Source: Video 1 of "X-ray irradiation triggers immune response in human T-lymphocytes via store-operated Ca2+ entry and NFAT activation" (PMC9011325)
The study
The authors expose human T cells (the leukemic Jurkat line and blood mononuclear cells) to x-ray doses relevant to tumor therapy, and use live imaging and immunostaining to test whether and how irradiation affects calcium signaling and T cell activation.

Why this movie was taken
It is part of the long-term recordings of cytosolic calcium after irradiation. Jurkat cells were loaded with the calcium dye Fluo-4 (shown in grey, brighter when cytosolic calcium rises) and exposed to 5 Gy x rays before filming; all cells in the field were irradiated. Cells were gently attached to coated glass coverslips in buffer with 2 mM calcium. Single panel, confocal live imaging. Recording started 5 min after irradiation; the printed clock is in h:min and runs from 00:00 to 02:59. The caption gives one image every 5 s, but the file has 450 frames, about 24 s apart by the clock, so it was probably thinned. The length of the scale bar is not stated.

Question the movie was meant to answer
Does cytosolic calcium change in Jurkat cells during the hours after x-ray exposure, and if so when, in how many cells and with what time pattern?

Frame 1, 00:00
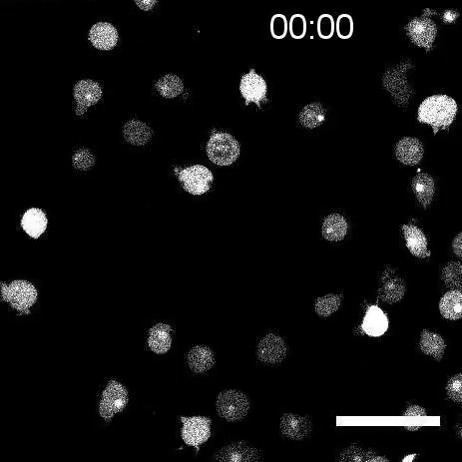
These Jurkat T cells normally keep resting cytosolic calcium near 100 nM, because pumps export it or return it to the endoplasmic reticulum. When the T cell receptor is engaged, IP3 releases calcium from the ER. The emptied store activates STIM1, which opens Orai1 channels in the plasma membrane, and the resulting entry, often oscillating, drives calcineurin and NFAT into the activation program. X rays bypass the receptor, but the radicals and DNA damage they produce could feed into the same machinery. With 2 mM calcium outside, both release and entry are possible, and Fluo-4 will report either.

Five minutes after 5 Gy, the population is mostly quiet but uneven: most cells show weak Fluo-4 signal, several are intermediate, and a few are very bright, two or three of them near saturation. Those few may already have raised calcium, but Fluo-4 is not ratiometric, so heavier dye loading or a leaky, damaged cell would look the same; only change over time can separate these. Many dim cells contain one compact bright spot, probably dye trapped in an organelle rather than a local calcium signal. Most cells are round, some with short protrusions, as expected for weakly attached lymphocytes. No unirradiated baseline is shown, so each cell must serve as its own reference.

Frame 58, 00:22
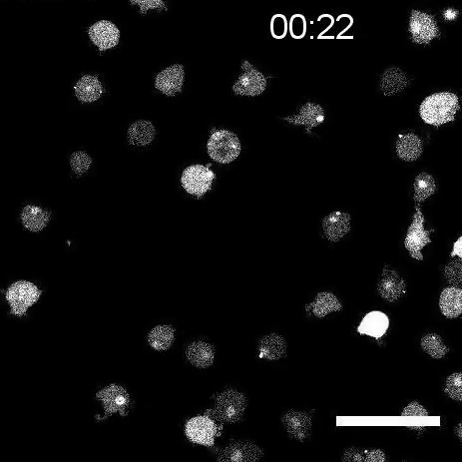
Individual Jurkat cells are raising cytosolic calcium and clearing it again within minutes, each on its own schedule. The very bright starting cells settled this. The upper-center one was at rest within about a minute and the left-margin one by 00:06, both still intact and holding dye. The third dipped from saturation to an intermediate level from 00:09 to 00:10 and was saturated again by 00:11, so its calcium also moves, although it never reached rest; heavy dye loading may raise its floor.

Other cells then took their turn: one at the upper left was saturated from 00:06 to 00:12 and again from 00:17 to 00:20, its neighbor flared for under a minute around 00:15, and a normally dim cell right of center spiked briefly at 00:08. Fluo-4 brightens across the whole cell and adjacent cells stay quiet, which argues against a spreading signal. Store release followed by Orai1 entry, then pump clearance, is the probable cycle, though the dye cannot separate the sources. Most cells remain at rest. Jurkat cells settling on bare glass also oscillate, which is why coverslips are coated (PMC5936756), so radiation is not yet proven as the trigger.

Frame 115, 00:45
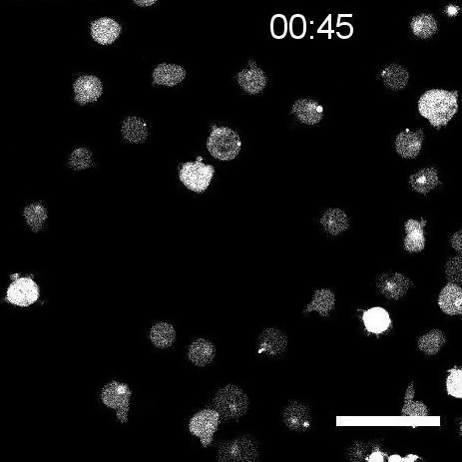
Calcium elevations in these Jurkat cells are still brief, asynchronous and self-limiting, and several cells now repeat them. A cell at the right margin was high at 00:22 and 00:26, low from 00:28 to 00:35, high again from 00:36 to 00:38 and once more at 00:40. The cell right of center spiked at 00:35 and 00:40, each time for about a minute or less. A cell at the upper left was saturated from 00:30 and back down by 00:32. At 00:41 three well-separated cells were high together, yet all had dropped by 00:45, when others at the right and lower margins were bright.

Recovery within one to two minutes means the pumps still work, and repetition suggests stores that refill and discharge again, probably with Orai1 supplying the calcium, though this is inferred. Many dim cells show no clear rise, so responsiveness varies.

The persistently bright cell lost its pointed outline and rounded up by 00:30. It has returned to saturation since its dip at 00:10 and still holds its dye, which argues against gross membrane rupture; sustained high calcium and a heavy dye load probably both contribute.

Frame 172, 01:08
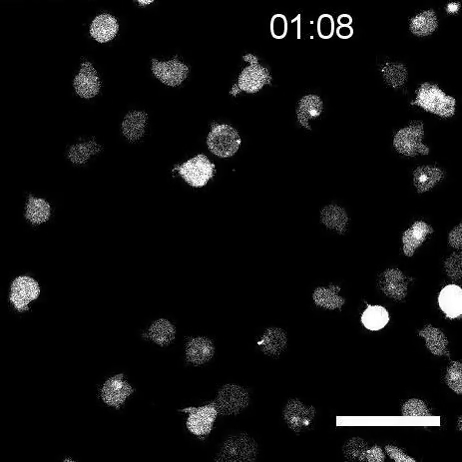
The Jurkat cells are still firing calcium elevations independently, and the pattern now includes fast repeats, brief single rises and longer plateaus. The cell right of center, dim at rest, flared at 00:52, 01:00, 01:02 and 01:07, so low resting Fluo-4 does not mean a cell cannot respond. The lower right-margin cell peaked repeatedly from 00:45 to 00:57, was mostly high from 00:59, then fell by 01:08. The left-margin cell peaked around 00:55, 01:00 and 01:06, never quite reaching rest between. New cells are joining: a dim one at the upper right fired at 00:52, and the one beside the persistently bright cell at 01:05.

The large upper-right cell has held a steady, intermediate signal without spiking. It was a smooth sphere until about 01:00, then blebbed, elongated and began to pinch at its waist by 01:08. A mitotic cell entering cytokinesis is the likeliest reading; its Fluo-4 fell only by about a sixth, which thinning could explain.

Alternating store discharge and refilling, with Orai1 entry prolonging some rises, probably underlies this variety. At 01:08 another right-margin cell has just saturated. The population is not synchronizing.

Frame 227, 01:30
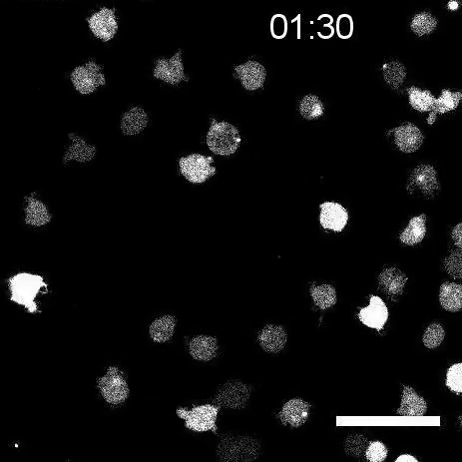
Several irradiated Jurkat cells are now in recurrent calcium signaling, each at its own pace. The left-margin cell was high from 01:16 to 01:19, recovered, then saturated again at 01:30. The right-margin cell that rose at 01:08 stayed high to 01:12 and repeated near 01:17 and 01:26. The cell right of center spiked at 01:11, 01:16, 01:26, 01:28 and 01:30, returning to rest each time within about a minute. The cell below them on the right margin fluctuated at a high level until 01:17, rested until 01:20, then held high from about 01:22. Refilled ER stores discharging again, with Orai1 entry sustaining the longer rises, probably explains both patterns. Many cells remain quiet.

The persistently bright cell went from round to angular and then notched, so its cytoskeleton is active and death is unlikely; a slight dimming at 01:24 suggests that saturation hides oscillations. Other cells also stay angular at peak calcium, so high calcium does not impose rounding. The large upper-right cell has pinched into two bodies of similar signal joined by a narrow waist, probably late cytokinesis, and neither body has spiked.

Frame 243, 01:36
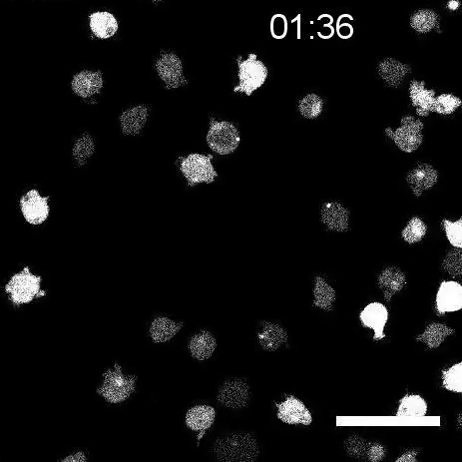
Single calcium elevations in these Jurkat cells can rise and clear within a minute or two, and the fastest vanish between one sample and the next. The cell right of center fell from saturation at 01:30 to rest about 24 seconds later. A small cell above it flared only at 01:31. The cell beside the persistently bright one climbed from 01:31, peaked at 01:33 and was back down at 01:34, so its rise was slower than its recovery.

Repeats can also be close together: one right-margin cell saturated at 01:33, recovered, then saturated again at 01:36, and the left-margin cell peaked at 01:30 and 01:35. The cell above that one has stayed high since 01:31, perhaps through prolonged Orai1 entry. Fast clearance fits strong pump activity, probably with mitochondrial buffering. Several separated cells are high together at 01:36, but their staggered histories argue against a shared wave.

The persistently bright cell has extended a tail, so it is still remodeling its cytoskeleton.

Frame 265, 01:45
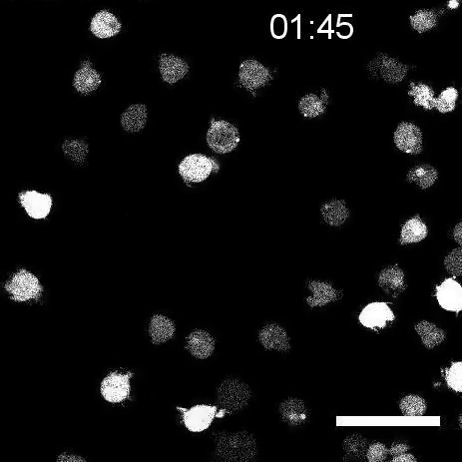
Recurrent calcium signaling in these irradiated Jurkat cells is irregular, with intervals that differ between cells and within one cell. A right-margin cell was saturated at 01:36, partly recovered at 01:38, peaked at 01:39, stayed lower from 01:41 to 01:44, then saturated again. The upper of the two left-margin cells rested from 01:38 to 01:42 before firing, while the lower one held its peak at 01:41 and 01:42. This probably reflects variable store refilling and IP3 receptor excitability, with Orai1 entry prolonging some rises.

New responders keep appearing an hour and a half after exposure: the oval lower-center cell fired for the first time at 01:38, and a dim cell at the upper left at 01:39. The lower-left cell, which had last risen at 01:23, fired again at 01:45. Another lower-center cell fell to rest by 01:38, and its compact bright spots remained, supporting organelle-trapped dye.

The lower-left cell had drawn in its lobes before its rise, so rounding does not require high calcium. The persistently bright cell retracted its tail by 01:38, then reshaped while still saturated.

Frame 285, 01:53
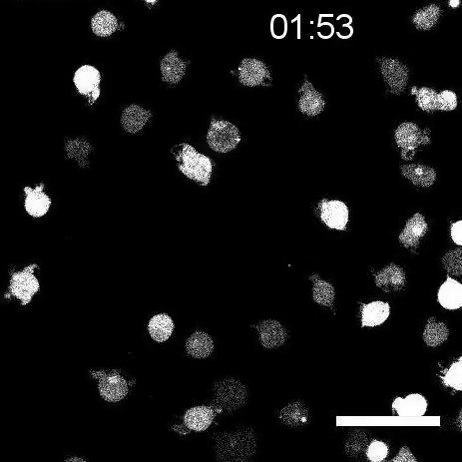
The irradiated Jurkat cells keep cycling calcium independently, and at least one now approaches a regular rhythm. A small cell cut by the right margin was high at 01:46, 01:50 and 01:53 and low between, an interval of about four minutes. Its larger neighbor fell from saturation by 01:46 and stayed lower until firing again at 01:53. The upper left-margin cell was dim by 01:48, spiked briefly at 01:50, rested, and saturated again from 01:52, whereas the one below it peaked at 01:49 and 01:50. Different rates of store refilling and Orai1 entry probably set these intervals.

Quiet cells are still recruited: a dim lower-center cell fired for the first time at 01:46, while one at the upper right, seldom active before, was bright only at 01:50. At 01:53 several scattered cells are high together, including the one right of center, which had also fired at 01:47 and 01:51; their differing histories still argue against a wave.

The persistently bright cell, now lemon-shaped, looks slightly less saturated at 01:49 and 01:53, evidence that saturation hides fluctuations. The central cell elongated as its calcium rose by 01:52, so elevated calcium does not prevent shape change.

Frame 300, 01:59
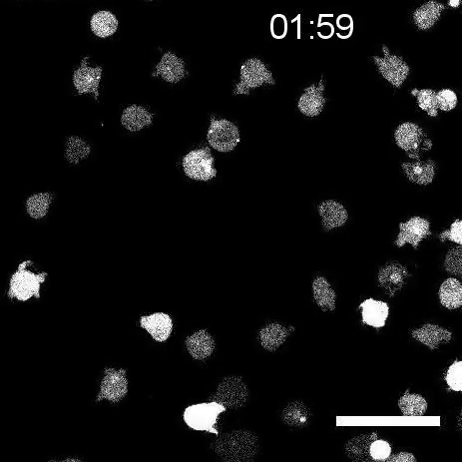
The irradiated Jurkat cells are still firing independently, and several repeat after about four minutes. The cell right of center was saturated at 01:53, at rest from 01:54 to 01:56, high again at 01:57 and back to rest by 01:59. The cell by the lower right margin had a similar cycle, with a longer second peak. The small right-margin cell was less clock-like than I suggested: it stayed high through 01:55, dipped at 01:56 and fired again at 01:57.

Clearance differs too. The upper-left cell recovered within a minute, whereas the upper left-margin cell fell only partway at 01:56, rebounded for about a minute and reached rest late in 01:58. A second discharge before the first load was cleared, supported by Orai1 entry, could explain that; a recovery time shared by all the cells would not.

A dim lower-center cell brightened throughout only at 01:58, although its compact spot had persisted, so organelle-trapped dye does not mark a nonresponder. Another cell to its left rose and partly fell before saturating at 01:59. The persistently bright cell remains saturated while reshaping.

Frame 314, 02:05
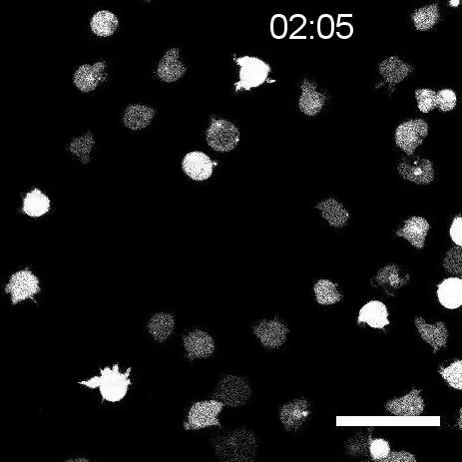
These irradiated Jurkat cells still signal independently two hours on, and single cells vary the form of their calcium rises. The lower-left cell peaked briefly at 02:01, was low by 02:02, began extending a process while low and saturated at 02:05. That extension preceded the second rise, so calcium probably did not start it, though brighter Fluo-4 makes thin spikes easier to see.

The upper left-margin cell instead climbed from 02:01 and stayed saturated from about 02:02, which probably needs Orai1 entry to balance pumping. The cell below it peaked at 02:02 and 02:03, then fell only to an intermediate level, so recovery can be incomplete.

The cell right of center rested from 02:00 to 02:03 and was bright only around 02:04, about six minutes after its previous rise, so the four-minute repeat I noted is not a stable rhythm. An upper-left cell flared only at 02:00, and an upper-center cell brightened moderately before saturating at 02:05, without recruiting neighbors.

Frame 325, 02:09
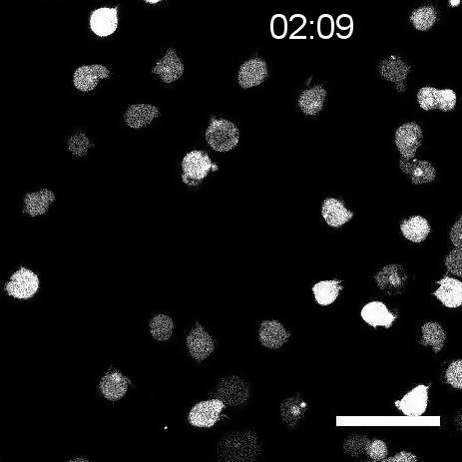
Repeated, unsynchronized calcium spiking continues in these irradiated Jurkat cells, and brief spikes and plateaus still run side by side. The upper-center cell recovered by 02:06, saturated again at 02:08 and was low by 02:09, so its pumps cleared that second load within about a minute. The upper-left cell instead has stayed saturated since 02:06, probably held there by Orai1 entry. The upper left-margin cell kept its plateau until about 02:08 and reached rest within the next minute. The cell right of center spiked at 02:05 and 02:08 and is rising again at 02:09, closer together than its previous six-minute gap, supporting variable refilling or IP3 receptor excitability.

The lower-left cell drew in its processes and rounded as its calcium fell from 02:06; dimming hides thin spikes, but the smooth body suggests real retraction. A lower-right cell changed from lobed to pointed before saturating at 02:09, so shape and calcium still lack a fixed order. The round cell left of center has formed a dim, bleb-like bulge, possibly local cortical weakening; injury is not established.

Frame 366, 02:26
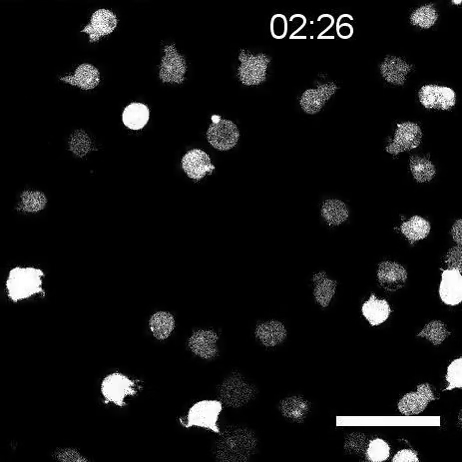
Two and a half hours after exposure, these irradiated Jurkat cells still fire, clear and reload calcium independently. The left-margin cell saturated by 02:12, fell by 02:17, saturated again at 02:20 and, after another dip, at 02:26. The cell beside the persistently bright one rose several times between 02:14 and 02:16, then stayed low. A dim upper-left cell spiked at 02:11 and 02:13, rested, and has saturated again now as a round cell. One of the large, very dim lower-center cells filled with signal at 02:20 and was at rest within a minute, so even the faintest cells can respond. Refillable stores with Orai1 entry remain the likely engine.

The persistently bright cell dimmed slightly at 02:17 and recovered by 02:18, again a fluctuation rather than dye loss. The two upper-right bodies have closed their waist since 02:09 and share one oblong outline, so their separation may have failed.

The round cell left of center has lost its bulge and kept its dye while its calcium rose and fell, which weakens my suggestion of injury. Its upper neighbor stays at rest, but a cap on its edge turned into an intensely bright protrusion from 02:18: perhaps a nearly sealed bleb filled with calcium, or an attached fragment.

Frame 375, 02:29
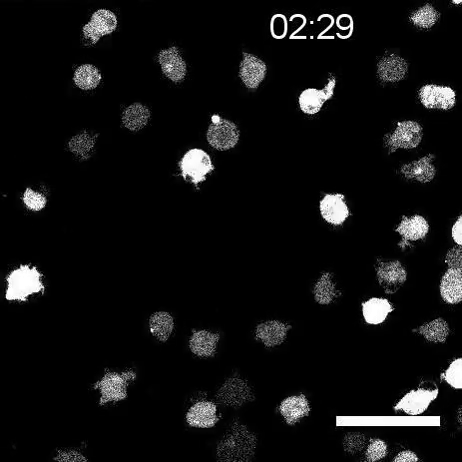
The irradiated Jurkat cells completed many calcium spikes in under three minutes, still without recruiting neighbors. The persistently bright cell itself fell to an intermediate level from late 02:26 to 02:27 and was saturated again by 02:28, so its calcium rises from a high floor. The upper-center cell rose by 02:27, saturated at 02:28 and was near rest by 02:29, while the cell to its left made two smaller rises within about a minute. So brief a gap seems too short for full store refilling, so partial discharge through IP3 receptors is more likely there. A lower-center cell spiked only once, late in 02:26. The lower-left cell became star-shaped after its calcium fell. The left-margin cell dipped and saturated again, probably with Orai1 entry.

The tailed cell to the upper right of center saturated only at 02:29, and its pre-existing tail brightened with its body, as expected of continuous cytoplasm. By contrast, the protrusion on the resting cell left of center stayed bright without affecting that cell, supporting a sealed bleb or attached fragment. The round cell below it has now saturated, making its edge spikes visible.

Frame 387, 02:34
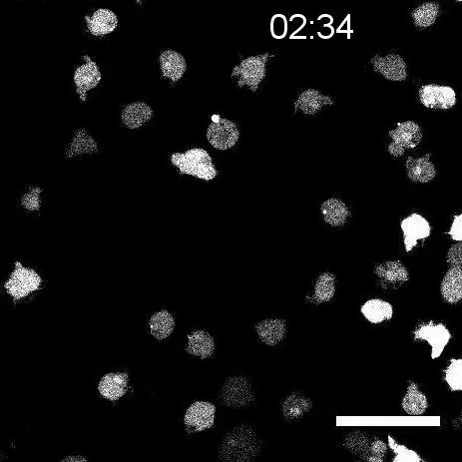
The persistently bright Jurkat cell dipped again at 02:30 and was saturated by 02:31, about three minutes after its previous dip, so its calcium is now fluctuating repeatedly. It never reached rest, so heavy dye loading or incomplete clearance may still raise its floor.

Elsewhere, repeats are tight. The cell above the scale bar was low at 02:31, saturated for one sampled moment late in 02:32 and low by 02:33. The lobed cell near the right margin peaked at 02:31 and 02:33, falling only to an intermediate level between, which suggests partial store discharge with Orai1 entry still active. The large right-margin cell stayed saturated from 02:30 to 02:32 without recruiting the dim cell touching it, further evidence against contact-borne spread.

A seldom active cell at the lower right bent into a crescent as its calcium climbed from 02:33, so rise and reshaping coincided, but cause and effect remain unresolved.

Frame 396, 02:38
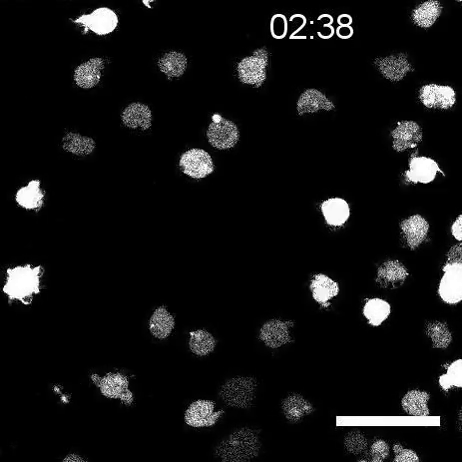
Calcium spikes in these irradiated Jurkat cells keep recurring within about three minutes, and two separated cells now fire nearly together. The cell right of center and a pointed one up and to its right, near the right margin, were both saturated at 02:35, at rest by about 02:36, and saturated again at 02:38. The pointed cell cleared its first load sooner. At 02:38 the small right-margin cell and the cell beside the persistently bright one rose in the same 24 seconds, yet the lobed cell lying among them stayed on its own slow decline, so chance overlap of similar refilling times is likelier than a relayed signal. The large right-margin cell saturated again from 02:37, once more without recruiting its dim neighbor.

The cell right of center was spiky during its first spike but smooth and round in its second, so the same calcium rise does not dictate one shape. The crescent cell lost its bend as calcium dropped by 02:35, and the round cell left of center rounded as its calcium declined; the left-side cell grew lobes before saturating at 02:37. A dim cell at the upper left, recruited only at 02:13, spiked again at 02:37.

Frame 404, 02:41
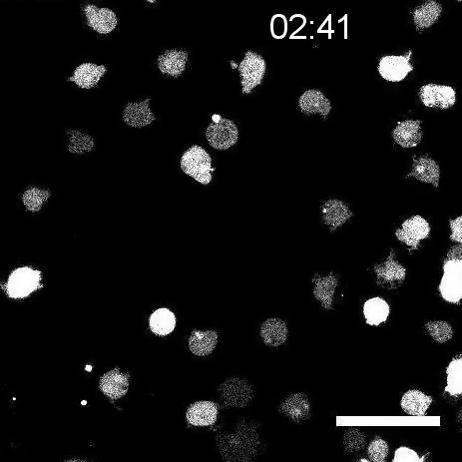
The irradiated Jurkat cells can clear a large calcium load abruptly: the pointed cell near the right margin and the cell right of center both went from saturation to near rest within about 24 seconds, then stayed low. That pace suggests calcium entry stops suddenly while pumps, and probably mitochondria, remove the load. Their matching falls make pure chance a little less comfortable, but the small right-margin cell, which rose with them, stayed saturated until 02:40, and the lobed cell nearby only brightened gradually, so a relay still lacks support.

Other cells recover differently. The pointed upper-left cell declined over about a minute to an intermediate level, and the cell above the scale bar held saturation from 02:39 into 02:40 before falling partway, perhaps with residual Orai1 entry.

A lobed lower-center cell rounded first, rose partway at 02:39, peaked at 02:40 and recovered that same minute; the oval cell to its left also rounded before saturating at 02:41. The left-margin cell instead withdrew its spikes while calcium stayed high. At the upper right, another cell has just fired.

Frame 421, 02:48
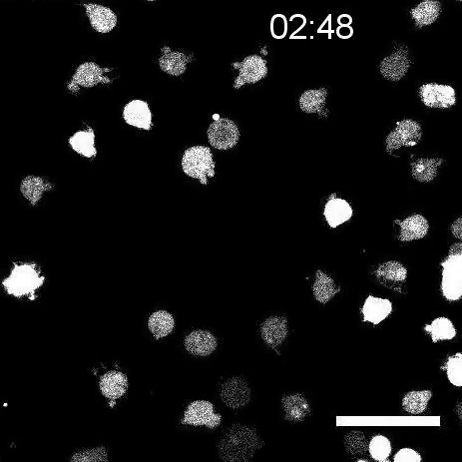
The two irradiated Jurkat cells that had fired together are now out of step, making a relay between them still less likely. The pointed cell near the right margin stayed at rest throughout, while the cell right of center spiked at 02:43, 02:44, 02:45 and 02:48. The cell beside the persistently bright one fired at 02:44 and 02:46, mostly in the gaps. The lobed cell near the right margin held a plateau from 02:41 to 02:45. Independent refilling and discharge of stores, with Orai1 entry prolonging that plateau, probably explains both the earlier overlap and its loss.

Spikes only one to two minutes apart show that clearance still outpaces entry at nearly three hours. The cell at the upper right and the oval one at lower center fell to rest by 02:42 and stayed low. The second large, very dim lower-center cell flashed to near saturation at 02:44 and was dark again 24 seconds later. At 02:46 the lower-right cell saturated with a dye-excluding pocket in its edge, gone by 02:48, perhaps a curled ruffle. Two adjacent upper-left cells are now high together; shared timing alone does not establish coupling.

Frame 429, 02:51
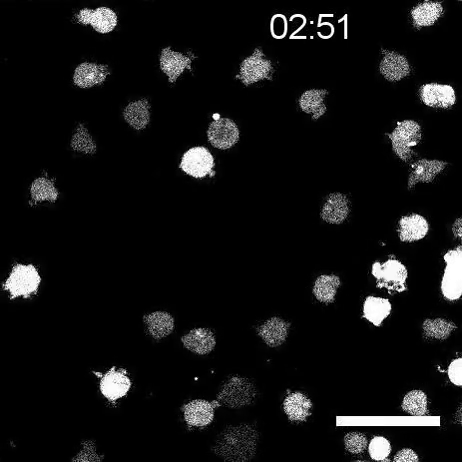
The two adjacent upper-left Jurkat cells shared a fall but not the next rise, which weakens the case for coupling: both had dropped by late in 02:48, then the upper one saturated again at 02:49 while the lower stayed at rest. A second spike so soon suggests partial store discharge. The cell right of center likewise fell only partway, rebounded at 02:49 and reached rest by 02:50, while the pointed cell near the right margin stayed quiet, so their earlier overlap has not returned.

The persistently bright cell dipped slightly at 02:49 and recovered, as it did at 02:30. A lower-center cell with organelle-trapped dye rose as a whole only at 02:50.

The cell just above the persistently bright one saturated at 02:51, making its lobed, pocketed fringe vivid. A faint fringe was already there at rest, so the calcium rise probably revealed these folds or blebs more than it created them.

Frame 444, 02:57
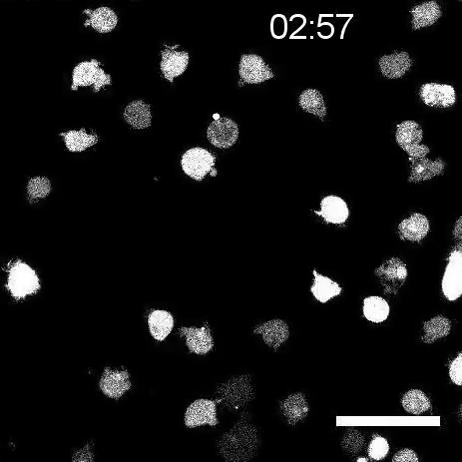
Four neighboring Jurkat cells on the right were high together at 02:51: the fringed cell, which had started first, then the cell right of center, the one beside the persistently bright cell and the lobed one near the right margin. They then diverged. The cell right of center had fallen by 02:52, the one beside the persistently bright cell peaked twice, and the lobed cell held its plateau into 02:52. The cell right of center and the one beside the bright cell saturated together again at 02:57, while the fringed and lobed cells stayed low. Such clusters invite the idea of a local signal, but these cells fire so often that chance overlap is expected, and distant cells at the upper left and lower center have also just risen.

Brief spikes continue almost three hours after exposure. The cell above the scale bar held high only from 02:52 to 02:54, and the oval right-margin cell fired only at 02:56, near rest a minute later, so clearance is still strong.

The fringed cell kept its faint pocketed edge after its calcium fell, confirming that the spike revealed those folds rather than made them. The lower-left cell regrew processes by 02:55, before saturating at 02:56. The persistently bright cell rounded up while still saturated.

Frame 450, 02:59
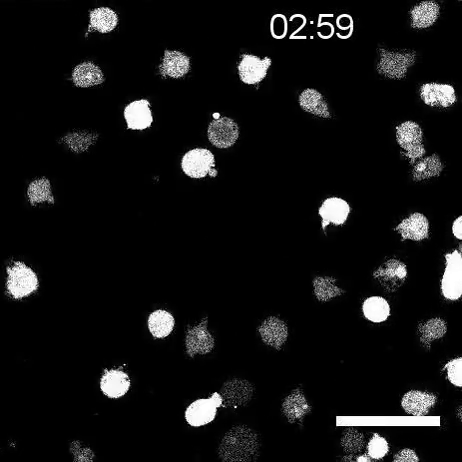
The Jurkat cells end the recording still cycling calcium, and the two that last fired together have separated again. The cell beside the persistently bright one was back to rest by the start of 02:58; the cell right of center lagged, reached rest later that minute, then saturated alone at 02:59. Independent store discharge and refilling still explains both best.

Other spikes are short: a lower-center cell with organelle-trapped dye was bright only at 02:58, while the upper-right and left-side cells each rose and recovered within about two minutes. A dim upper-left cell, silent since 02:49, saturated just as filming ended.

Another lower-center cell extended a blunt protrusion before saturating late in 02:58, and the dim cell it meets stayed dark, so contact again relayed nothing.

Over three hours, nearly all irradiated cells showed repeated, irregular, unsynchronized rises, with more cells taking part as time passed and pumps still clearing each load. Store release plus Orai1 entry is the probable engine. Without unirradiated cells here, this movie alone cannot attribute the spiking to x rays, but in an earlier study 67% of Jurkat cells oscillated one hour after 1.25 Gy against 7% of sham-treated ones (PMC5936756).

